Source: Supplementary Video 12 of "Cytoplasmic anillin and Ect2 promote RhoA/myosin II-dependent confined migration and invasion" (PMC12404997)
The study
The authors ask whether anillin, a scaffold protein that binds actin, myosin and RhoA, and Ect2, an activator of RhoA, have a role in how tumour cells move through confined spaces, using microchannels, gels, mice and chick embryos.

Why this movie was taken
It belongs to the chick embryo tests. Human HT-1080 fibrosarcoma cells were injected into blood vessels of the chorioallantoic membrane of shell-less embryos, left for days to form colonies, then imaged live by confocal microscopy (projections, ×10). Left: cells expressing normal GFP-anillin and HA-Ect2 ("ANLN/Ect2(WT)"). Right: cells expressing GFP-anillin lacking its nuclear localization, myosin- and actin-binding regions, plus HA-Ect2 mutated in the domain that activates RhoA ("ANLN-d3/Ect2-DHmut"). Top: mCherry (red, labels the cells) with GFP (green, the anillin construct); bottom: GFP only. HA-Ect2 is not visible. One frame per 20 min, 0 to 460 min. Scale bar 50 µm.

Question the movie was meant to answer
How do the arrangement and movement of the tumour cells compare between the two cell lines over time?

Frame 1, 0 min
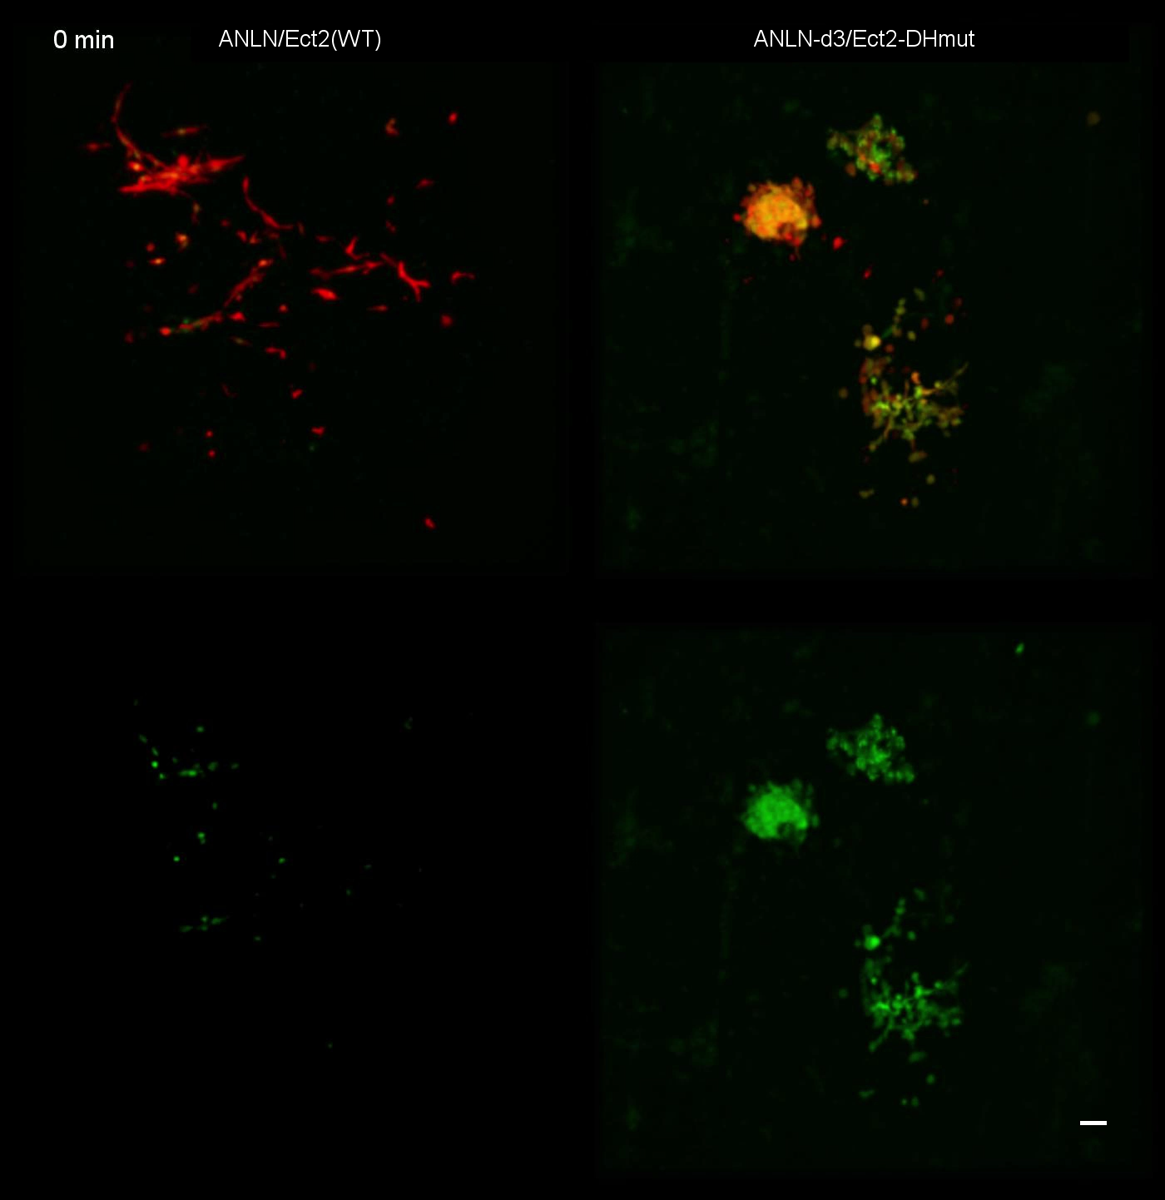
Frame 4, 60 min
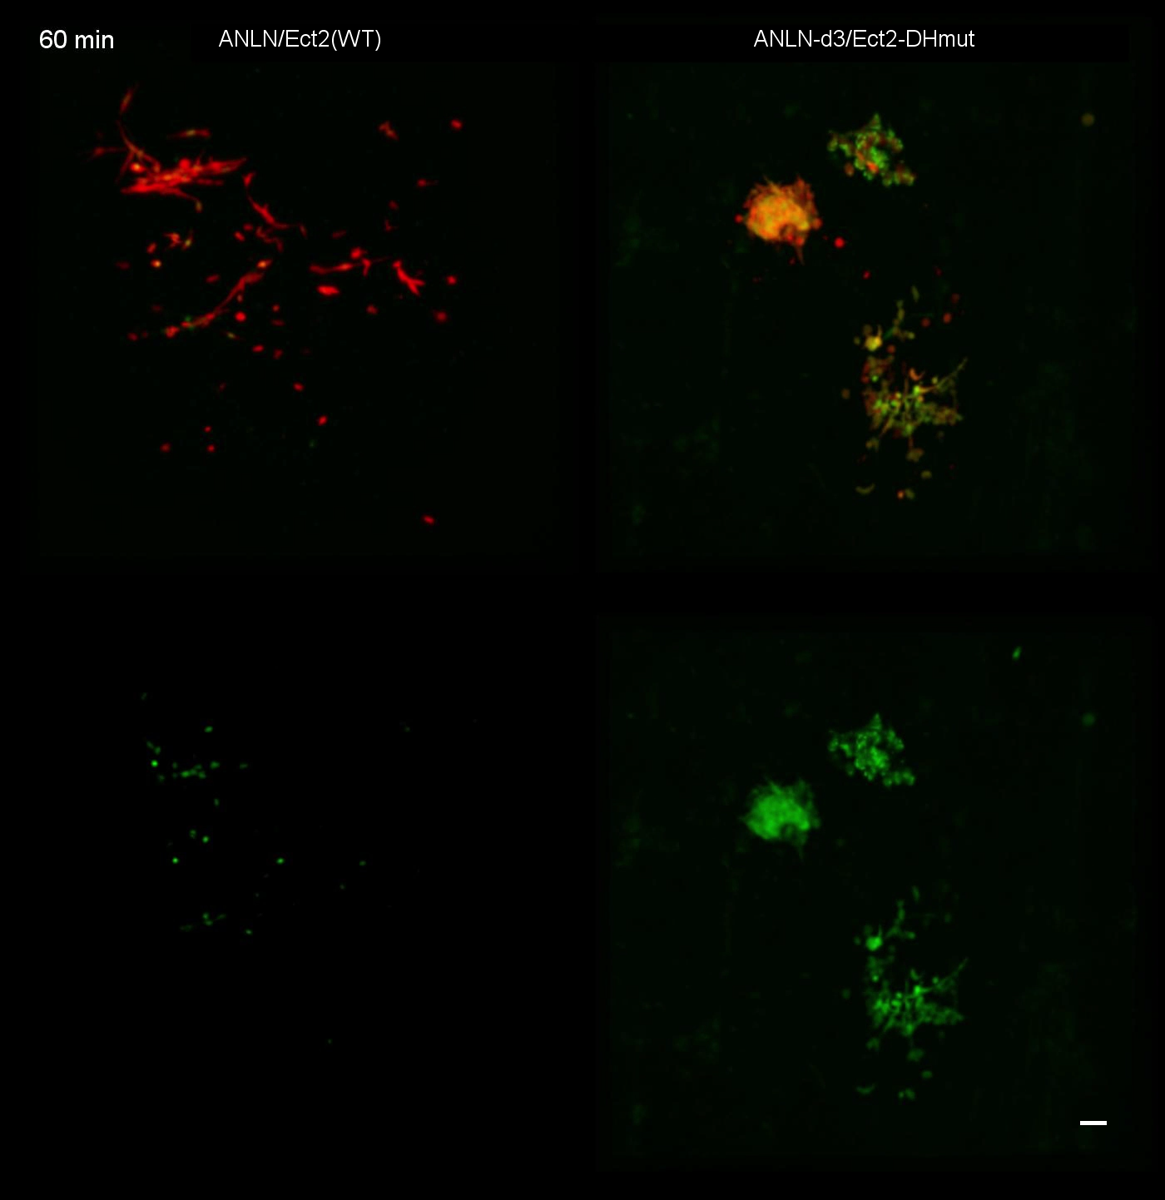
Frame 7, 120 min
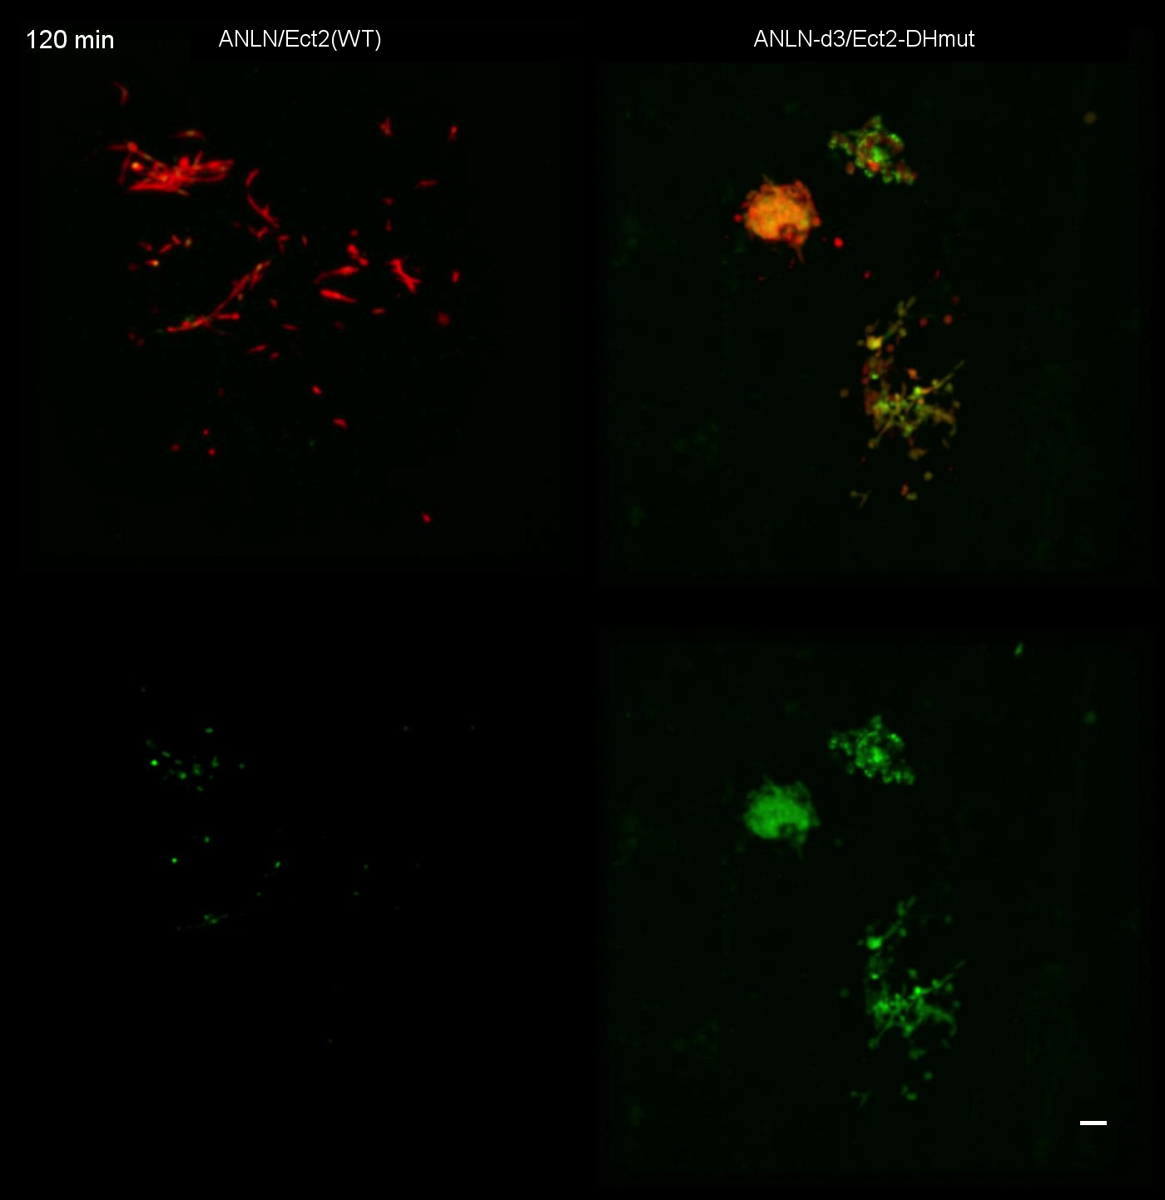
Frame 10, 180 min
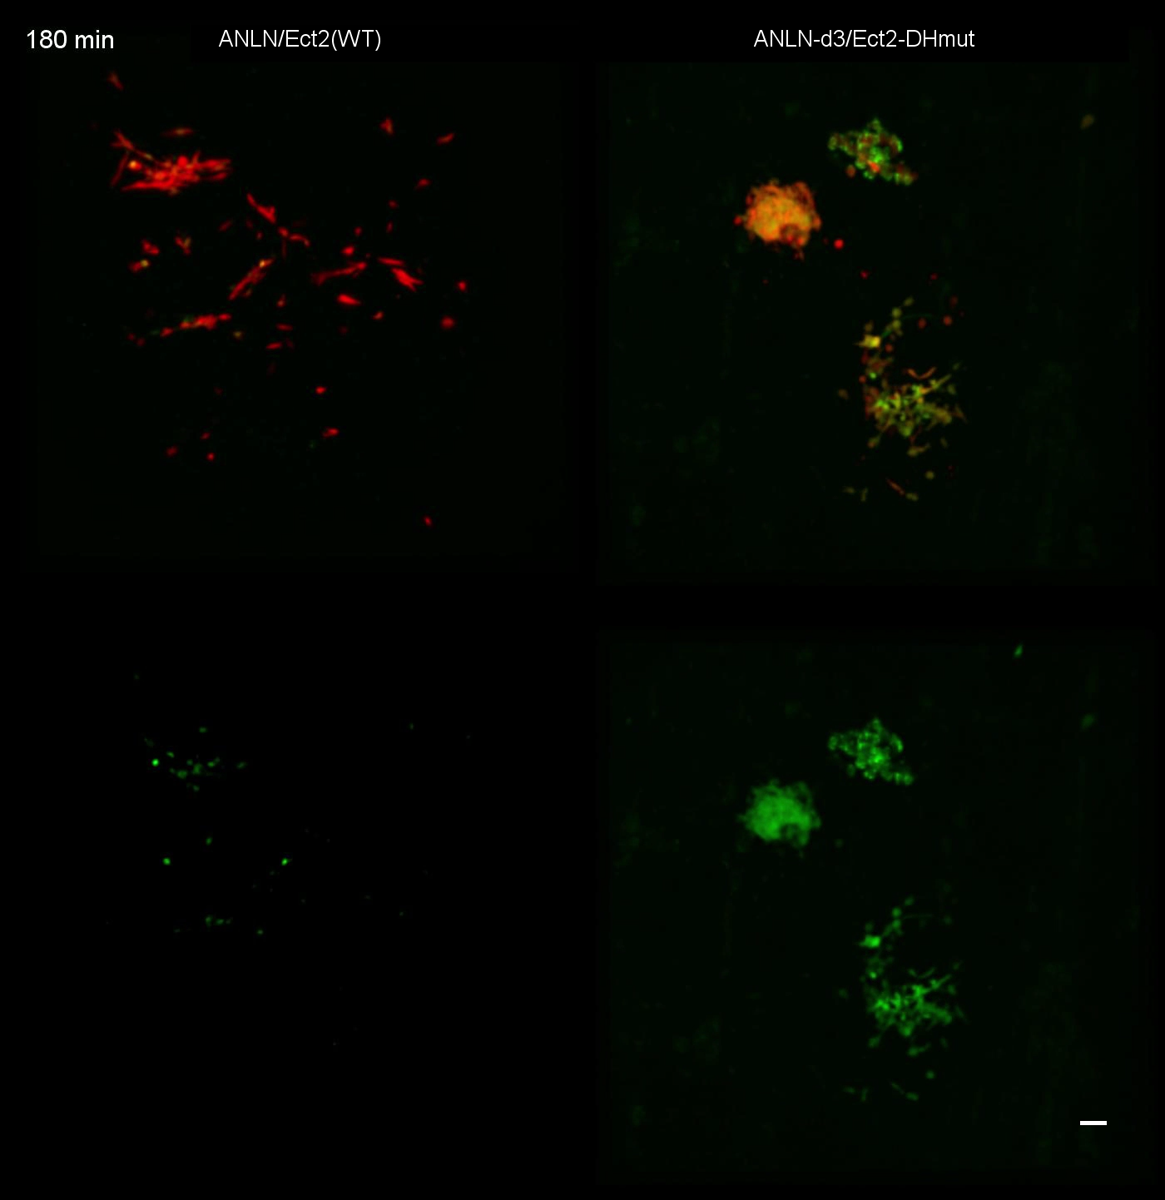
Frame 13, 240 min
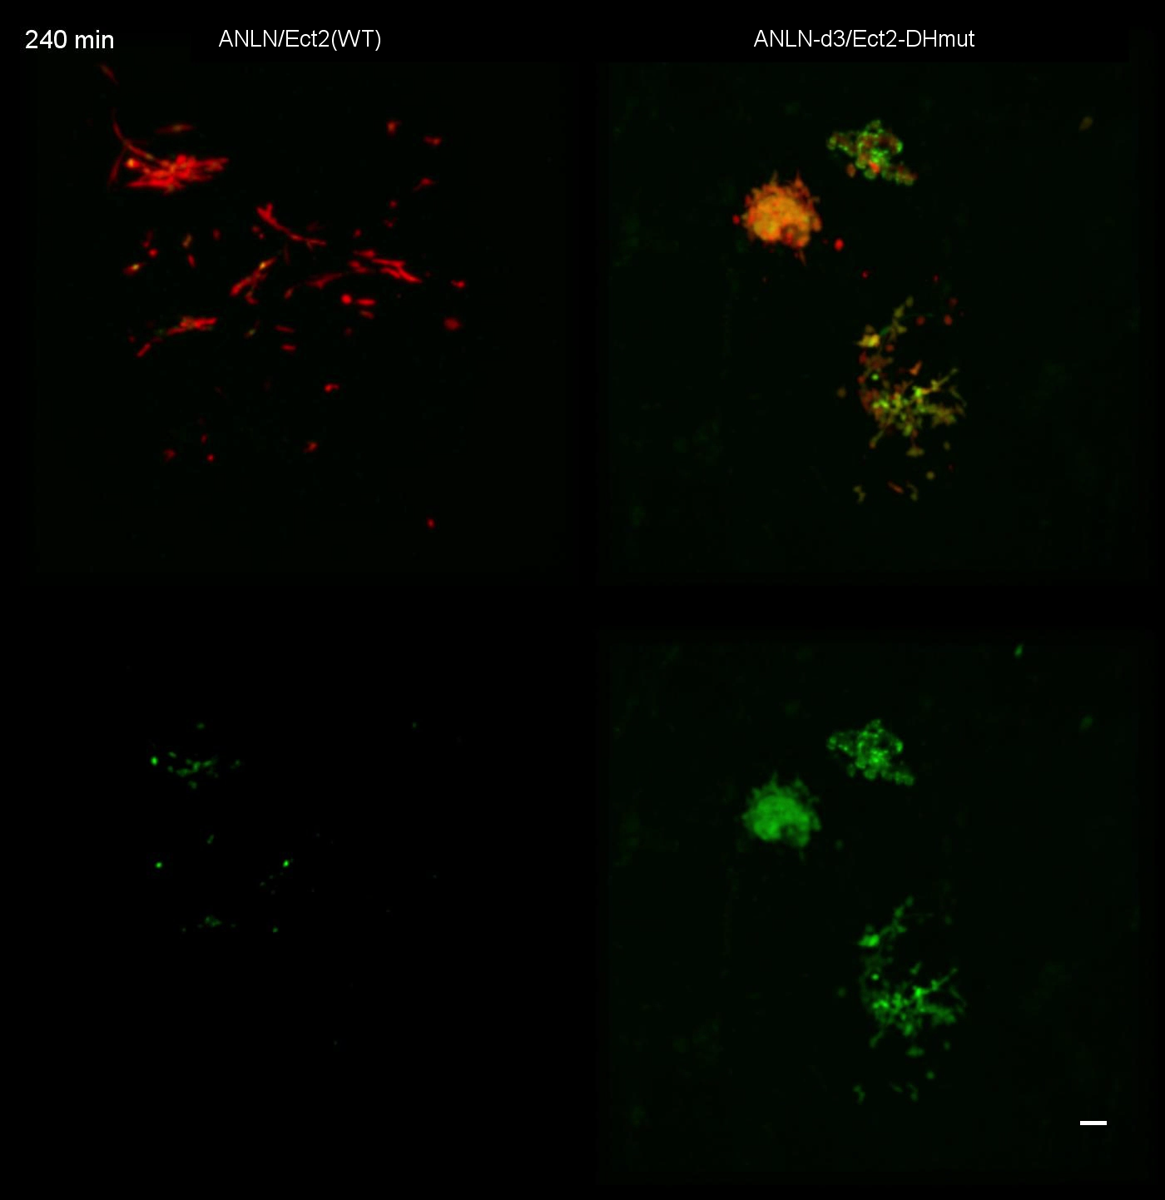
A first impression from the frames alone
The two most persistent, brightest GFP-anillin spots belong to cells that barely relocate, while the travelling cells show little GFP. Seen: from mid-movie these two compact spots stand out more than most other GFP spots, several of which fade. The chain spot keeps its place while processes around it remodel, and the other creeps slowly. The two sparse-area travellers and the cell that left the long strand show little GFP. Known: anillin is nuclear in interphase, rises towards mitosis and is degraded on mitotic exit. Inference: strong nuclear retention, late cell-cycle state or overexpression may go with reduced migration, so nuclear brightness would not measure the pool active in motility. Counter-evidence: other GFP-spot cells do move, one near 120 min and one near 420 min, and so few bright cells could be coincidence.

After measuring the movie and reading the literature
Bright anillin cells: one still, one moving
Of two tumour cells with lasting bright anillin spots, one stays put and the other travels as far as most dim cells; a weak tendency for bright cells to move less is possible in this single movie, and the source paper already reports a related link.

What could not be tested comes first: cell-cycle stage, true nuclear/cytoplasmic ratio and depth are not measurable in this clipped, low-magnification movie of one wild-type field.

Most tumour cells here carry faint GFP-anillin; a few show a compact, nucleus-sized bright spot. The first reader proposed that the two most persistent bright spots mark cells that barely move. This holds for 1 of 2. The chain spot drifts only 10-12 µm in 7.7 h. The isolated cell moves 37-49 µm, farther per hour than 26 of 49 dim tracks even on the lower estimate. The upper and lower panels drift apart by about 7 pixels, but relative to the chain cell the isolated cell shifts about 45 µm in both.

Both spots brighten, 3.3-fold and 1.7-fold, while local mCherry falls slightly, so a display change is unlikely. The named travellers are close to GFP background, but two weaker GFP-spot cells travel 72 and 82 µm.

Across 55 red-cell tracks outside the dense bundle, GFP and net speed show no rank correlation (rho -0.10, p=0.46, interval -0.36 to 0.18). Against that reading, 4 of the 6 brightest tracks are nearly static, and a threshold I chose afterwards gives lower hourly displacement for bright tracks (5.5 versus 10.2 µm, p=0.015; net speed p=0.054). GFP-spot tracks also gave rho -0.36 (p=0.018), weakening outside the bundle (p=0.13). A modest effect is therefore possible, not shown.

The late-cycle idea has limited support. Of four bright spots followed, one doubles its green area in a single frame with total signal conserved and later dims; another elongates and fades, although half its signal had gone before it elongated. Division is one reading; overlap, focus and nuclear rupture are others. Anillin-GFP is known to be higher in G2 than in G1, and HT-1080 cells in S/G2 are slower in confinement.

The interpretation is largely the authors' own. They split 113 wild-type metastatic cells by nuclear/cytoplasmic anillin and report that cytoplasmic-low cells are markedly slower (Fig. 6i); the preprint calls the groups 'low or high nuclear anillin'. What remains new is only the use of total brightness, where this field is weak and mixed. One nucleus-bright cell crossing a microchannel also shows that brightness alone does not stop movement.

I conclude: observation half right, related mechanism already reported, cell-cycle confound plausible but untested. A cell-cycle reporter with resolved nuclear and cytoplasmic anillin would decide.

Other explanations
A. Nuclear retention of anillin slows cells (authors' finding). About 30%, may act together with the best explanation. For: Fig. 6i; 4 of 6 bright tracks nearly static; display core/surround about 8-14 for the chain spot and 20 or more for the isolated spot, above the authors' cut-off of 5, though clipping makes this only suggestive; chain path speed 6.2 um/h (0.0017 um/s) is near their slow class. Against: isolated cell path 10.9 um/h (0.0030 um/s) is at their fast-class mean, although pixel jitter inflates it.
B. S/G2 cells migrate less in confinement (HT-1080 Fucci: 18% less, 42% less under confinement). About 15% as main cause, overlaps A. Stage untested here.
C. Depth, focus or display scaling makes the brightening. Under 5%: green rises while red falls, field totals have no trend, other spots fade. Depth itself was not measured.
D. Dead compact debris. Under 5%: both stay mCherry-positive and the isolated cell moves.
E. Drift. The panels differ by about 7 px (13 um), which changes slow speeds but cannot remove the isolated cell's 45 um shift relative to the chain cell.

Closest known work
Nearest: PMC12404997 (opened, source): same cells and assay, nuclear/cytoplasmic anillin against speed in 113 cells. Left over: total brightness instead of ratio, in one lesion, where the result is weak and mixed. 
PMC10802709 (opened, preprint): Fig. 6i legend calls the wild-type groups 'low or high nuclear anillin', nearly the first reader's idea. 
PMC6627020 (opened): S/G2 HT-1080 cells are slower than G1 cells in confinement; no anillin. 
PMC5249142 (opened): anillin-eGFP intensity and location follow the cell cycle; zebrafish retina, no tumour speed. 
PMC6947866 (abstract only): anillin loss and overexpression in breast cancer migration; no per-cell nuclear brightness.

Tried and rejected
Global scaling as the cause of brightening. Saturation and repeated frames. Correlations of GFP and GFP/mCherry with net, path and hourly movement, with and without the bundle, long tracks only, duplicates merged. My earlier statement that bright cells are not slower: narrowed, because the merged threshold split still gives p=0.012-0.054. Exact nuclear/cytoplasmic ratios: clipped black level, coarse pixels. A two-daughter split of the bundle cell: not claimed, because a neighbouring spot merges and leaves.

